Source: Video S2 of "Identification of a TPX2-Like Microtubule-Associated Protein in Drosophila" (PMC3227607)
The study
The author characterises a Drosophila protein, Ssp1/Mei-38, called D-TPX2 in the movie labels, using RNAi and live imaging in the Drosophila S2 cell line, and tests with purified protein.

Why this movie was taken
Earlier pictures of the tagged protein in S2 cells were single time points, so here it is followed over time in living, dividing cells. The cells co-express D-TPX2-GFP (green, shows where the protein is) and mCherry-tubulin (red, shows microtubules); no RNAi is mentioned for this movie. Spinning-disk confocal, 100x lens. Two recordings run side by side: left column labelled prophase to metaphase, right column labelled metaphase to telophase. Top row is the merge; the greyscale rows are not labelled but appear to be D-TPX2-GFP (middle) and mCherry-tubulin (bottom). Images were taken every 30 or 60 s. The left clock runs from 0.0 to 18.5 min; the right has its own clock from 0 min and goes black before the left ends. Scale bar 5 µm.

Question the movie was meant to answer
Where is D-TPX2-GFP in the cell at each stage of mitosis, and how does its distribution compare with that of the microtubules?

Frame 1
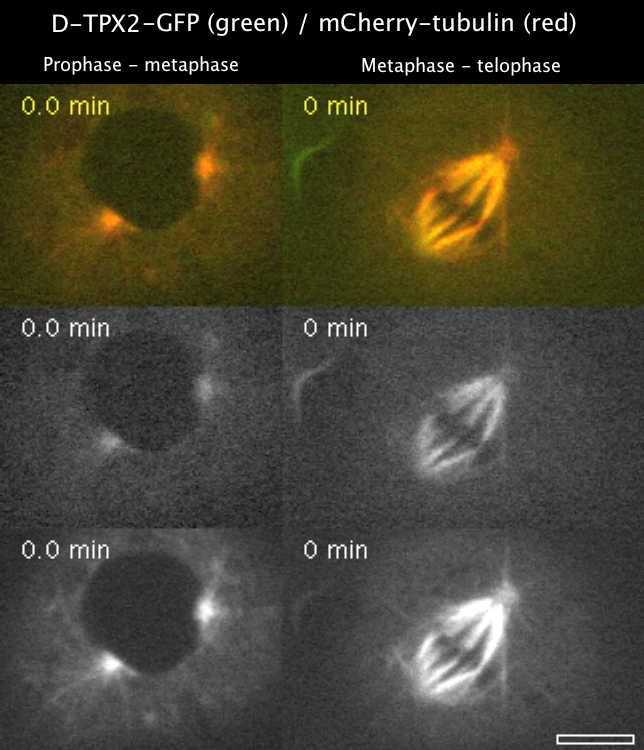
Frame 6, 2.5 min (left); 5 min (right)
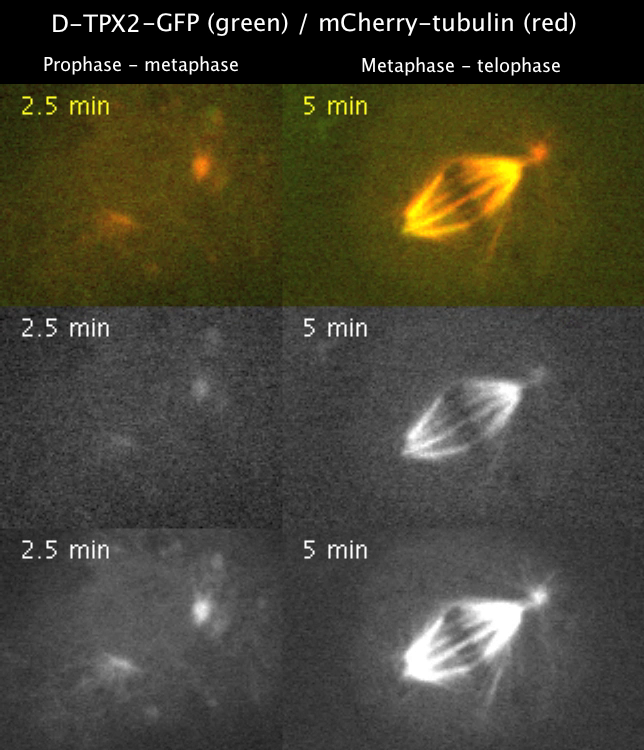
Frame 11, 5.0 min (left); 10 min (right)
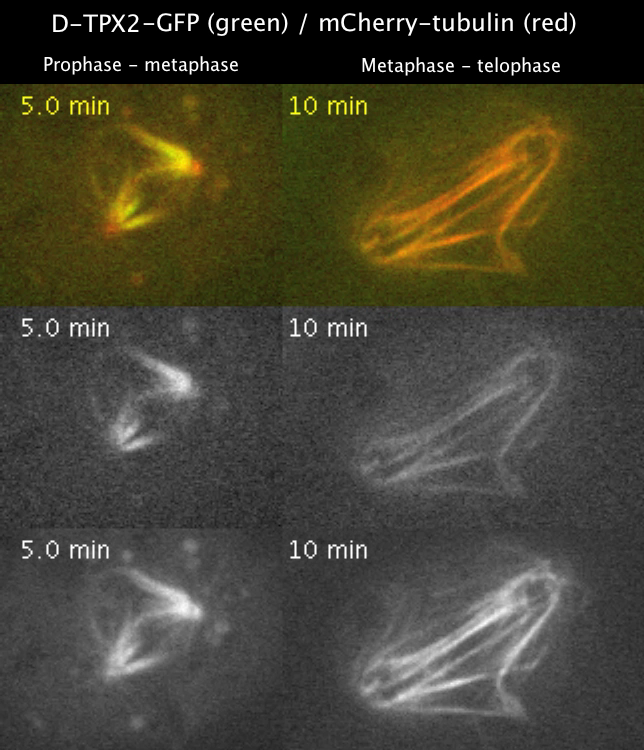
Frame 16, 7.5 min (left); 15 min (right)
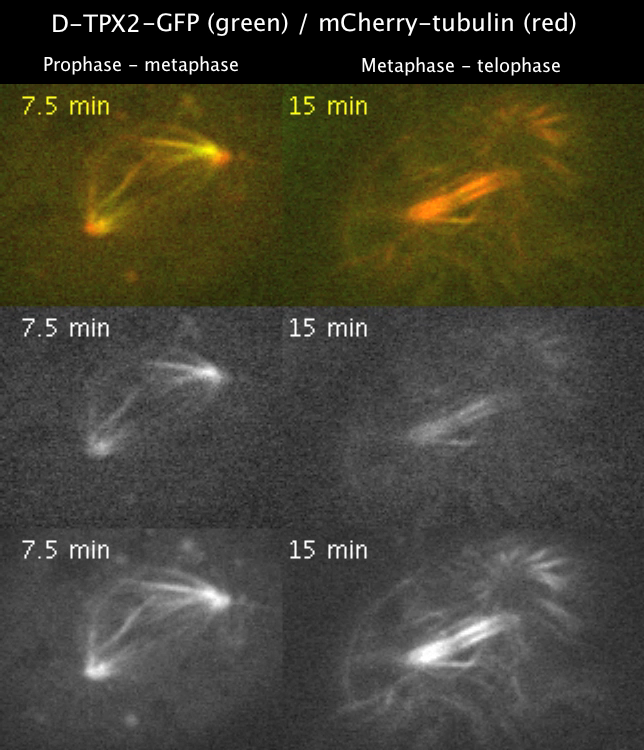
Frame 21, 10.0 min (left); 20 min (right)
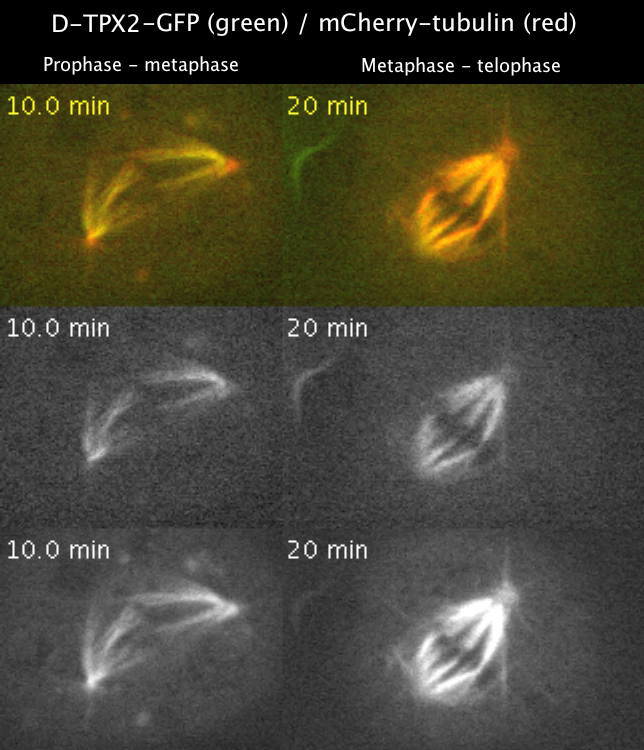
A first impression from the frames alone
First spindle fibres carry much more D-TPX2 per tubulin than any later microtubules in this cell. Seen: at 3.5 to 4.5 min the new short fibres are crisp in D-TPX2 but weak in tubulin. By 5.0 to 5.5 min the tubulin has caught up, and the centrosomes stay tubulin-rich throughout. The notes estimate the early ratio at about twice that of the prophase asters. Inference: D-TPX2 may load at or ahead of microtubule growth, marking newly nucleated or branching microtubules, and then be diluted as the bundles add tubulin. It could instead recognise a chromosome-side signal that is strongest just after nuclear opening. Vertebrate TPX2 has a nucleation role, but the fly protein has been treated as divergent, so early over-loading would be informative.

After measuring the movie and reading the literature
First spindle fibres briefly carry extra D-TPX2
In the one fly cell filmed through nuclear opening, the first short spindle fibres carry about four times more D-TPX2 per unit of tubulin than the microtubules around the centrosomes and about twice as much as the later spindle, and the excess fades within about two minutes.

First the limits: this is one cell, with no chromosome marker, no second GFP binder and no perturbation. What is seen is a ratio over time; the cause is untested.

The nucleus opens at about 2.0-2.5 min, when diffuse signal enters it. Until 3.0 min the only bright microtubules are the centrosome asters, poor in D-TPX2: background-corrected GFP/tubulin is 0.38. At 3.5 min short fibres appear inside the former nuclear area with a ratio of 1.59, then 1.46, 1.14, 0.94 and 0.86 at 30 s steps, drifting to 0.66 by 18.5 min. Local line profiles agree, 1.96 falling to about 0.75. Of 15 fibre segments in frames 8-10, 14 exceed every one of 100 segments from frame 13 on. The first reader's observation is right, and the contrast with the asters is nearer fourfold than twofold.

Artefact is unlikely. Rows are linear copies of the merge and unsaturated at the time; allowing channel shifts leaves the lower fibres unchanged, though some upper ones drop; widths are similar in both colours. In one frame, aster and neighbouring fibre stand at 0.39 and 1.73.

Loading ahead of growth is not shown: in frame 9 tubulin lies under the lower fibres with matching shape, but the match is weak in frame 8 and 30 s sampling cannot give order. A taste for new lattice is disfavoured: on one microtubule in Video S3, two growths both show the lowest ratio at the tip. A fixed pool spread over more polymer explains neither the jump nor the low asters beside it. The best remaining reading is a chromosome-side preference, which oocyte work on this protein supports, with kinetochore PP2A-B56 proposed as mechanism, although its effect on full-length protein was modest.

Why the ratio then falls is open. GFP drops at matched tubulin, which suggests real loss. But when the spindle is cut by distance from the pole, bundle cores do not show a clear twofold fall, so later addition of poorly bound interpolar microtubules remains a serious rival.

The source paper shows the 4-min frame in Fig 2A and says fibres were heavily decorated from 4 to 12 min; it gives neither the overshoot nor the decay. A later S2 paper calls the protein uniform in all mitotic phases. The spatial preference is known; only the brief peak in time is new. The deciding test is many cells at 2-5 s with a kinetochore marker, S225 and docking mutants, and a neutral microtubule binder.

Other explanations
1. Mixing (~23%): early segments are one D-TPX2-rich class; later pixels add poorly bound interpolar microtubules. FOR: Fig 2C shows less D-TPX2 in the interpolar zone; tubulin signal rises 34k to 217k from 3.5 to 5.0 min; zone cores change little. AGAINST: even the 95th-percentile pixel and the highest later segment (1.03) stay below early segments.
2. Fixed pool spread over more polymer (~8%). FOR: ratio drops as polymer rises. AGAINST: does not explain the jump or the low asters in the same frame; whole-field GFP median does not fall.
3. Intrinsic preference for newly grown lattice (~5%). AGAINST: on one microtubule in Video S3, two growth phases both give the lowest ratio at the tip (0.90 and 1.04 at 0-5 px) and a maximum of 1.72 and 1.58 some 20-35 px behind (also). The paper calls binding uniform (Fig 4D). Tubulin there is rhodamine-labelled, so only the trend counts.
4. Loading ahead of growth, marking nucleation or branching (~5%). AGAINST: tubulin lies under the fibres with matching shape (correlation 0.78-0.80 on three lower-pole fibres, frame 9; lower or none, -0.13 to 0.69, in frame 8). The weak frame 8 match leaves this open; 30 s sampling cannot show order. D-TPX2 was judged not the dominant chromatin nucleator in embryos.
5. Artefact of background, motion, focus or display (~4%): tested in checks.

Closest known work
Nearest: PMC3227607 (opened, source): same cell and same enrichment on early spindle fibres. Left as new: the number, the peak at first appearance, and the decay in ~2 min.
PMC12669969 (opened): same protein, stronger on chromosome-near microtubules at comparable tubulin; metaphase-arrested, taxol-treated fixed oocytes, no time course.
PMC9323100 (opened): same protein in S2 cells; required for kinetochore-driven regrowth and present on the first regrowing foci, but 'uniformly distributed on the spindle MTs during all mitotic phases'. This runs against a marked early difference, at least by eye; its Fig S6 could not be viewed.
PMC6469034 (opened): Patronin, a different protein, shows bright short segments near chromosomes in live prometaphase that extend poleward.
PMC3898610 (opened): embryo GFP-D-TPX2 only weakly on spindle area and centrosomes; D-HURP on spindle but not astral microtubules after nuclear opening.
Vertebrate branching papers (PMC6519983, PMC6959992): search abstracts only.

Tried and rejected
Background as cause: rejected. Channel shift: rejected for lower fibres, reduces some upper ones. Defocus by width and bleaching: no sign. New-lattice preference (one microtubule, two growths): opposite sign. Distance-from-pole zones: meant to separate mixing from real decline; did not show a twofold core decline, confounded by asters in frames 8-10; my earlier statement that half-spindle fibres clearly fall is withdrawn (0.97 to 0.79 from frame 11 to 38 only). Right cell: ~0.5 in metaphase, 0.36-0.43 from anaphase on; heavy tubulin saturation and other display scale, so not comparable; its frame 21 resembles its frame 1 again and was disregarded. A check's profile fit failed on a library argument and a check returned nothing; both redone.

